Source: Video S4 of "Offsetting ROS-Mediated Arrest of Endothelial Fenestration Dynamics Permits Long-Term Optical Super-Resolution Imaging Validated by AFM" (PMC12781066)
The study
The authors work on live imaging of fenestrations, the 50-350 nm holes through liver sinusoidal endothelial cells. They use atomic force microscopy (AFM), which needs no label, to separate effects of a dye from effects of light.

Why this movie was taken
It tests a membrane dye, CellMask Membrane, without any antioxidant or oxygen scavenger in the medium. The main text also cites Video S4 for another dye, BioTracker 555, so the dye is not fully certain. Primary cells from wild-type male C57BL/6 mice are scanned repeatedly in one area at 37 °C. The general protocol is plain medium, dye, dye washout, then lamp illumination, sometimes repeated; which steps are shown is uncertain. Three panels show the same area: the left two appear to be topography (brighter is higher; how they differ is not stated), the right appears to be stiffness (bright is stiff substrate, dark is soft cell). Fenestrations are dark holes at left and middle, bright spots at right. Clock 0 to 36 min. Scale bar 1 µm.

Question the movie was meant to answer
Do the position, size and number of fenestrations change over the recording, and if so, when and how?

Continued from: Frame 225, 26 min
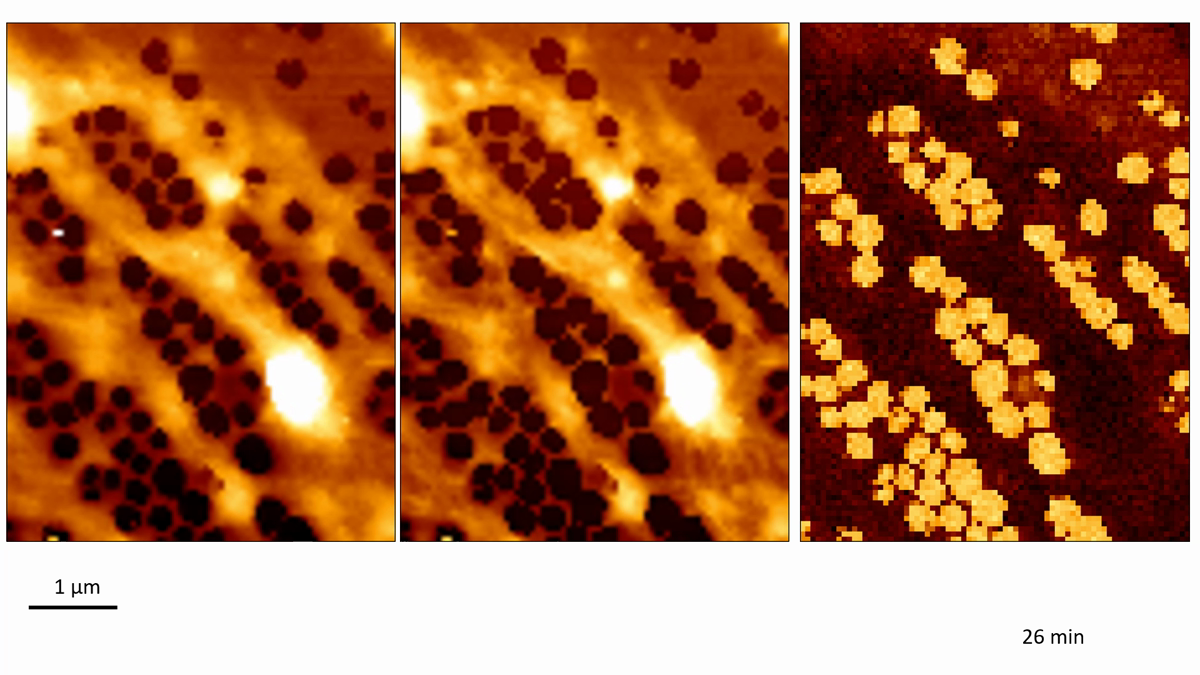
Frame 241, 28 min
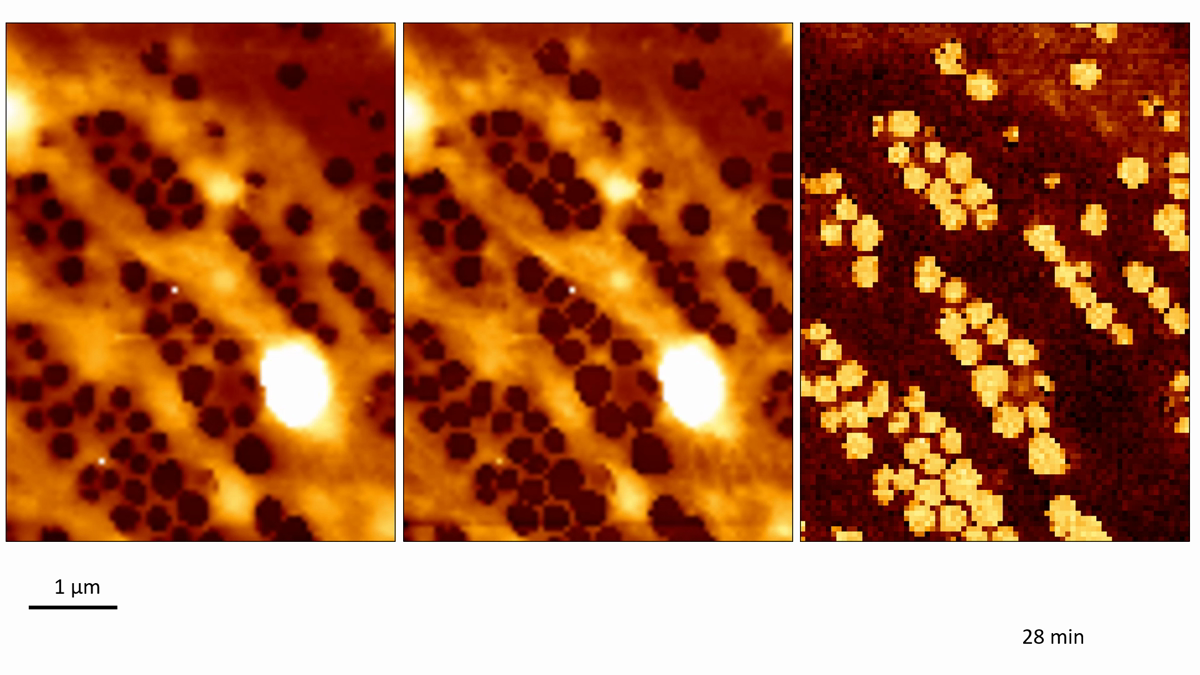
The cell's fenestrations become slightly tighter and better separated, while the mound on the main ridge persists and grows a little toward the central lane. Cytoplasmic bridges are resolved again in the lower plate, the central lane and beyond the ridge, and their stiff spots are smaller and more distinct. This supports the view that the bridges hard to detect at 26 min were thin or deflected rather than lost. The change is within the fluctuations seen earlier.

The smallest pores narrow most clearly. Both isolated pores beside the upper plate give weaker stiff signals, and one of a small pair near the upper edge becomes shallower, so these may be partly closing. The small pore between the mound and the central-lane depression also loses stiff signal, perhaps because gathering cytoplasm encroaches on it, although the tip reaches the floor poorly beside a tall structure. The depression itself remains unopened, and larger pores show no general closure about ten minutes after the second exposure.

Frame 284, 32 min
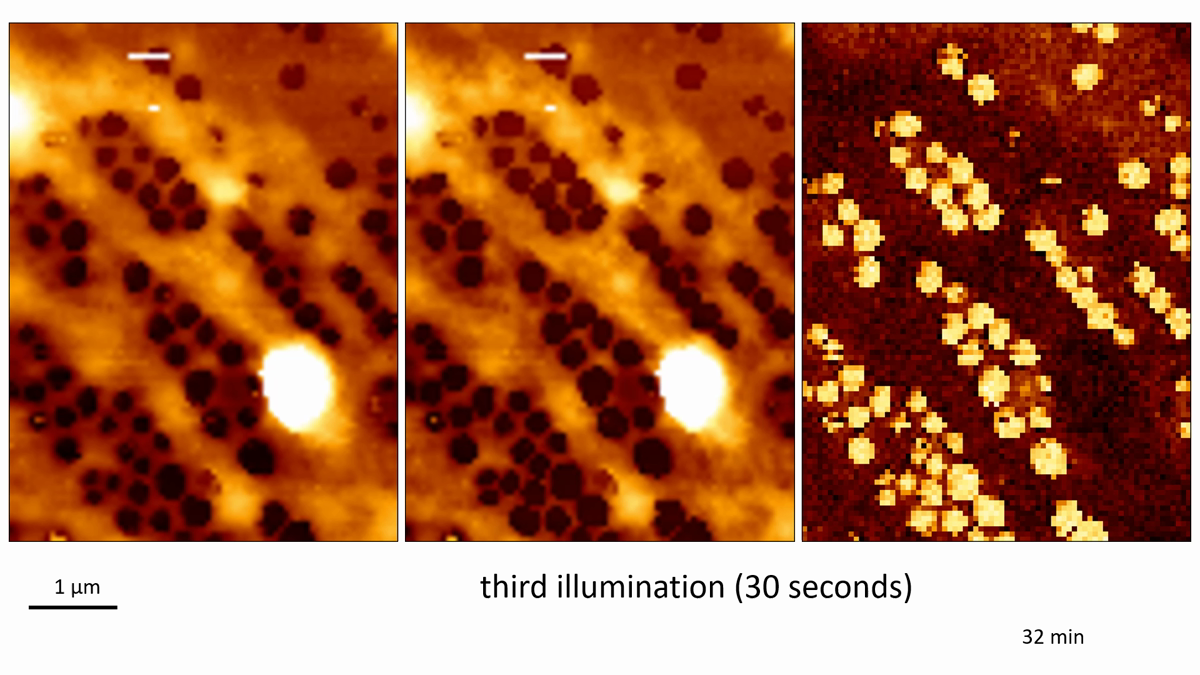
The cell's fenestrations narrow further and stand farther apart by the scan marked with the third 30-second illumination. Positions are kept and nearly every pore can still be matched, but the stiff spots shrink across the lower plate, central lane and upper plate in two similar steps, at 30 and 32 min, continuing the decline begun at 28 min. Open area is now about 18% of the field, near its starting level. The smallest pores change most: several in the lower plate and one at the top of the central lane now give broken stiff signals, some with a speck of material inside, so they may be partly closing or poorly reached by the tip. The two beside the upper plate stay barely open.

Cytoplasm spreading back between pores could explain this. Tightening began before the label, so light alone is unlikely to be its cause. Separation also sharpened in the second illuminated scan, however, and lamp heating of the cantilever could alter tip contact.

The mound persists without clear growth, its neighbouring larger pores stay open, and the central-lane depression remains unopened.

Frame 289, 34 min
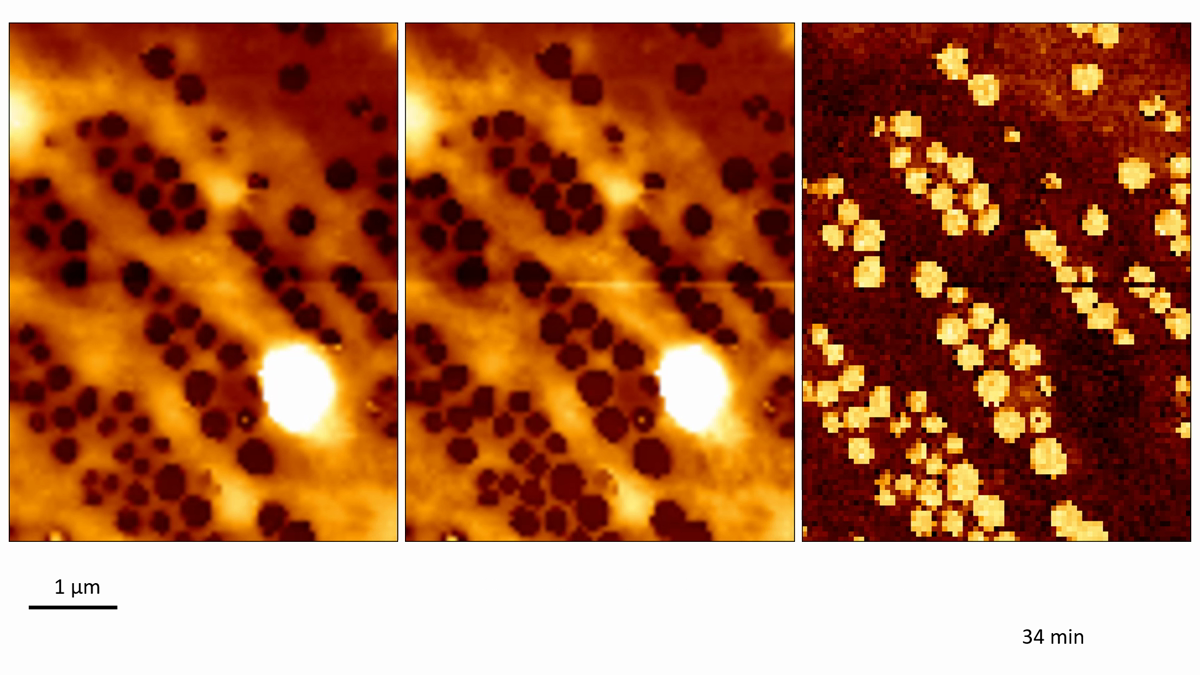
The cell keeps its fenestrations open and separate through the first two minutes or so after the third marked exposure. Nearly every pore can be matched to one at 32 min, and open area edges up from about 18 to 19% of the field, so the tightening has stopped and slightly reversed rather than gone on to closure.

Several small pores recover slightly. In the lower plate and at the top of the central lane, broken or speckled stiff signals become more solid, so the partial closure suggested at 32 min was probably brief or due to poor tip contact. The two pores beside the upper plate and a small pair near the upper edge also give somewhat stronger signals, but remain small.

One pore below the mound now contains a raised speck with a soft centre inside a stiff ring, perhaps membrane or debris lodged in the opening. The mound persists at about the same size, and the central-lane depression stays unopened. No prompt closure or other clear light response is evident.

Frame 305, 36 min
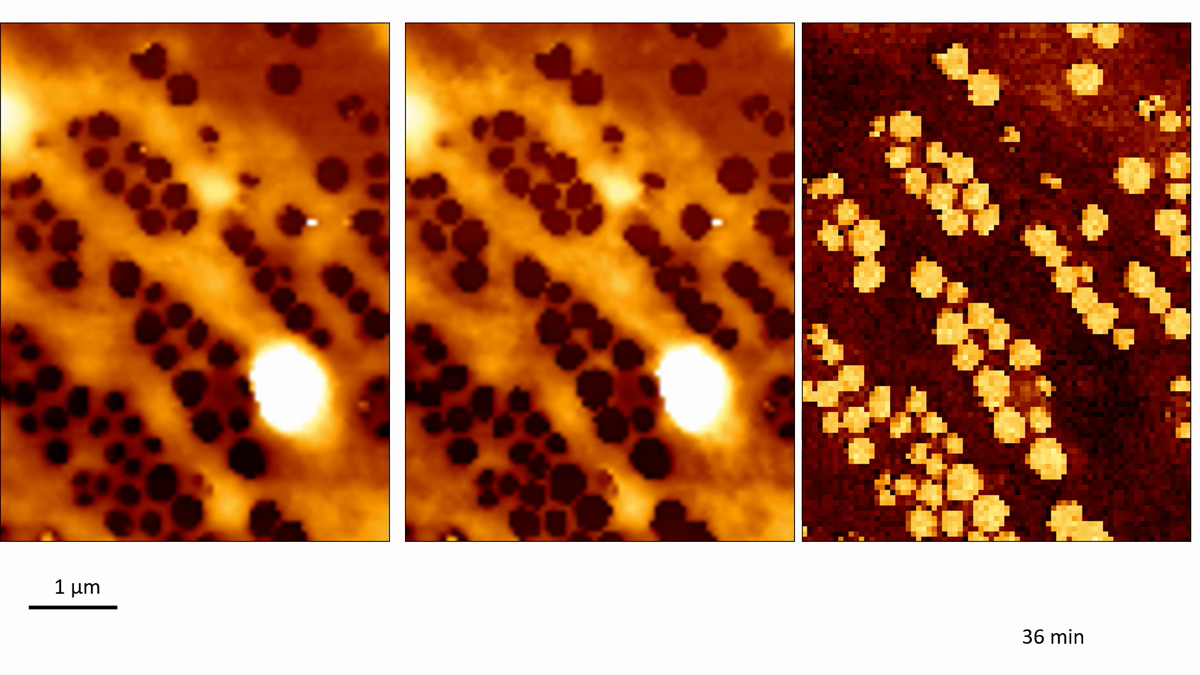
The cell's fenestrations widen again by the last scan, about four minutes after the third marked exposure. Nearly every pore keeps its place, but about half enlarge clearly, none shrinks to match, and open area rises from about 19 to 22% of the field. The pore below the mound has lost its speck and again gives a solid stiff spot, so that opening did not seal. Beside the upper plate, the small pore next to the raised spot narrows to a slit, continuing its fluctuation near closure. The mound persists, and the central-lane depression never opens, so it was probably just thin cytoplasm between pores.

Across 36 minutes, the cell lost its straight fibres between 4 and 8 min, and from about the same time its pores stopped jostling and became fixed relative to each other while their diameters rose, fell and rose again. A few small pores nearly closed, but there was no general loss or lasting merging. The fixing follows the first exposure of a recording titled CellMask membrane, which fits a combined dye and light effect; without a matched unilluminated recording, cumulative scanning cannot be excluded.

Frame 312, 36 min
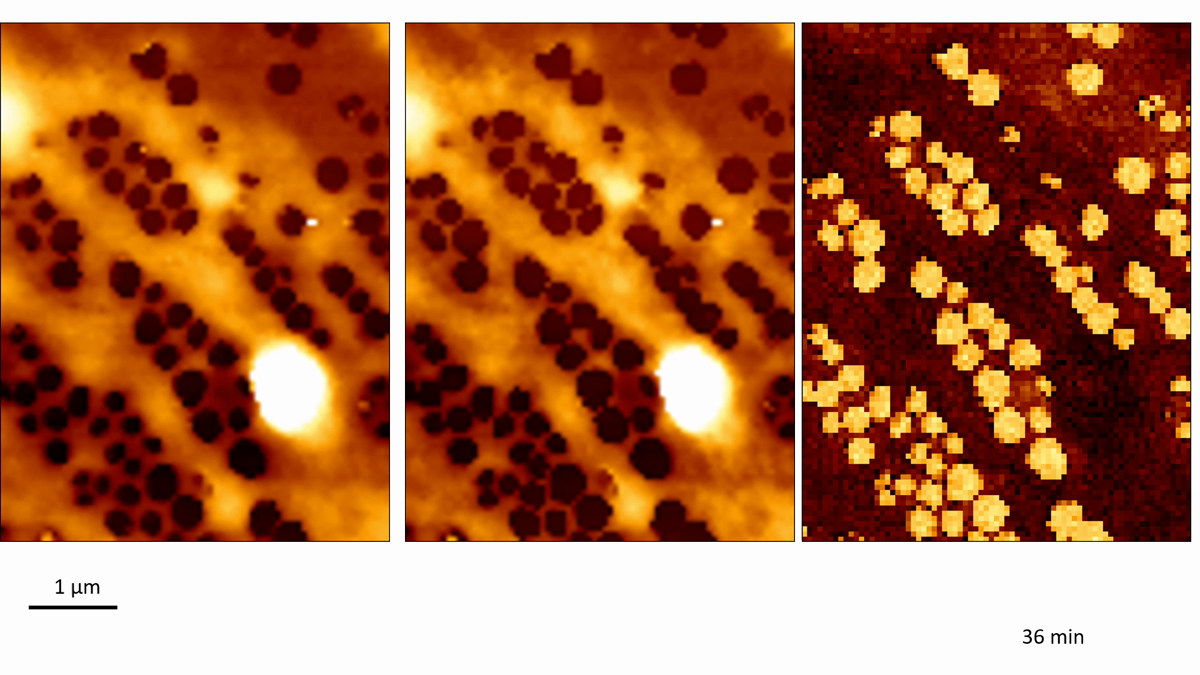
The cell shows no new behaviour here: the clock still reads 36 min, and every fenestration, cytoplasmic bridge and the mound are identical in both height and stiffness. Living endothelium rescanned by a tip would differ at least slightly at pore rims, as it did between all earlier scans, so this is the last scan held on screen. It adds no further time after the third exposure.

The conclusion therefore rests on the earlier scans. The fenestrations stayed open to the substrate and, from about 6 min, hardly moved relative to each other, while their diameters and the thin bridges between them fluctuated, and the few pores that came close to closing were small. The period after the third exposure covers only about four minutes, so a slower response of the membrane or actin to dye or light could have been missed.

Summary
Liver sinusoidal endothelial cells filter plasma through fenestrations, open pores grouped into sieve plates; from other work, actin and spectrin support them. This cell, in a recording titled CellMask membrane, starts with pores in lanes between thin, straight ridges, probably stress fibres. Through 4 min, spanning the first marked exposure (2 min), pores jostle by 35-45 nm per two minutes at constant size. Between 4 and 8 min the straight fibres largely disappear, broad soft ridges replace them, and pore movement falls to about 10-20 nm per scan, near the sampling limit, for the rest of the movie. Pores then widen in place from 8 min, mean diameter rising from about 260 to 330 nm by 14 min. They narrow briefly at 18 min (second exposure scan), widen again at 20-26 min, narrow steadily at 28-32 min (third exposure at 32 min) and widen again by 36 min. The main ridge condenses into a mound, clearest from 24 min. Two isolated pores beside the upper plate shrink and fluctuate near closure.

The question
Positions: they change at first, then become fixed. Individual movement drops from 4-6 min, after the first exposure, leaving mainly a slow shared shift that could be drift; neighbours and lanes persist to 36 min. Size: it changes strongly. Open area rises from about 17 to 25% of the field between 6 and 14 min, then swings between 18 and 25%, with no consistent immediate change at the three exposures. Number: it stays about the same, 82 to 91 pores per scan with touching pores separated by estimate, so area changes come from diameter. Cause is not settled: only one scan precedes the first exposure label, the dye's addition and washout are not shown, and no unilluminated control is included. Loss of fibres and fixing of pores after the first exposure fit a dye and light effect, but tip contact or scanning could contribute.

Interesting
1. Fenestrations stay open yet stop moving as straight fibres vanish. In other AFM work 75% stay open for less than 20 min and they migrate within plates (PMC7311612); in a companion recording in plain medium the plates reshape from scan to scan, though it is more coarsely sampled. The loss of movement is fairly sure, its cause a guess: light-driven oxidation of dyed membrane or its cytoskeleton could freeze pores without closing them. Dye without light, light without dye, and scanning alone would test it.

2. Isolated pores diverge: two beside the upper plate nearly close at times by 16-36 min, while most plate pores enlarge. Local actin or membrane tension may set each pore's diameter, as the Rho-ROCK pathway is thought to do (PMC9456121). The divergence is fairly sure, the mechanism a guess. Tracking single pores with mild actin or ROCK inhibition would test it.

3. The main ridge changes from paired thin fibres (0-4 min) to a tapering mass (6-16 min), then a soft, rounded mound (18-36 min), yet neighbouring larger pores stay open. It could be contracted actin, cytoplasm, an organelle or attached debris. The sequence is certain, its identity unknown. Correlative actin and organelle staining, with scanning-only controls, could separate these.

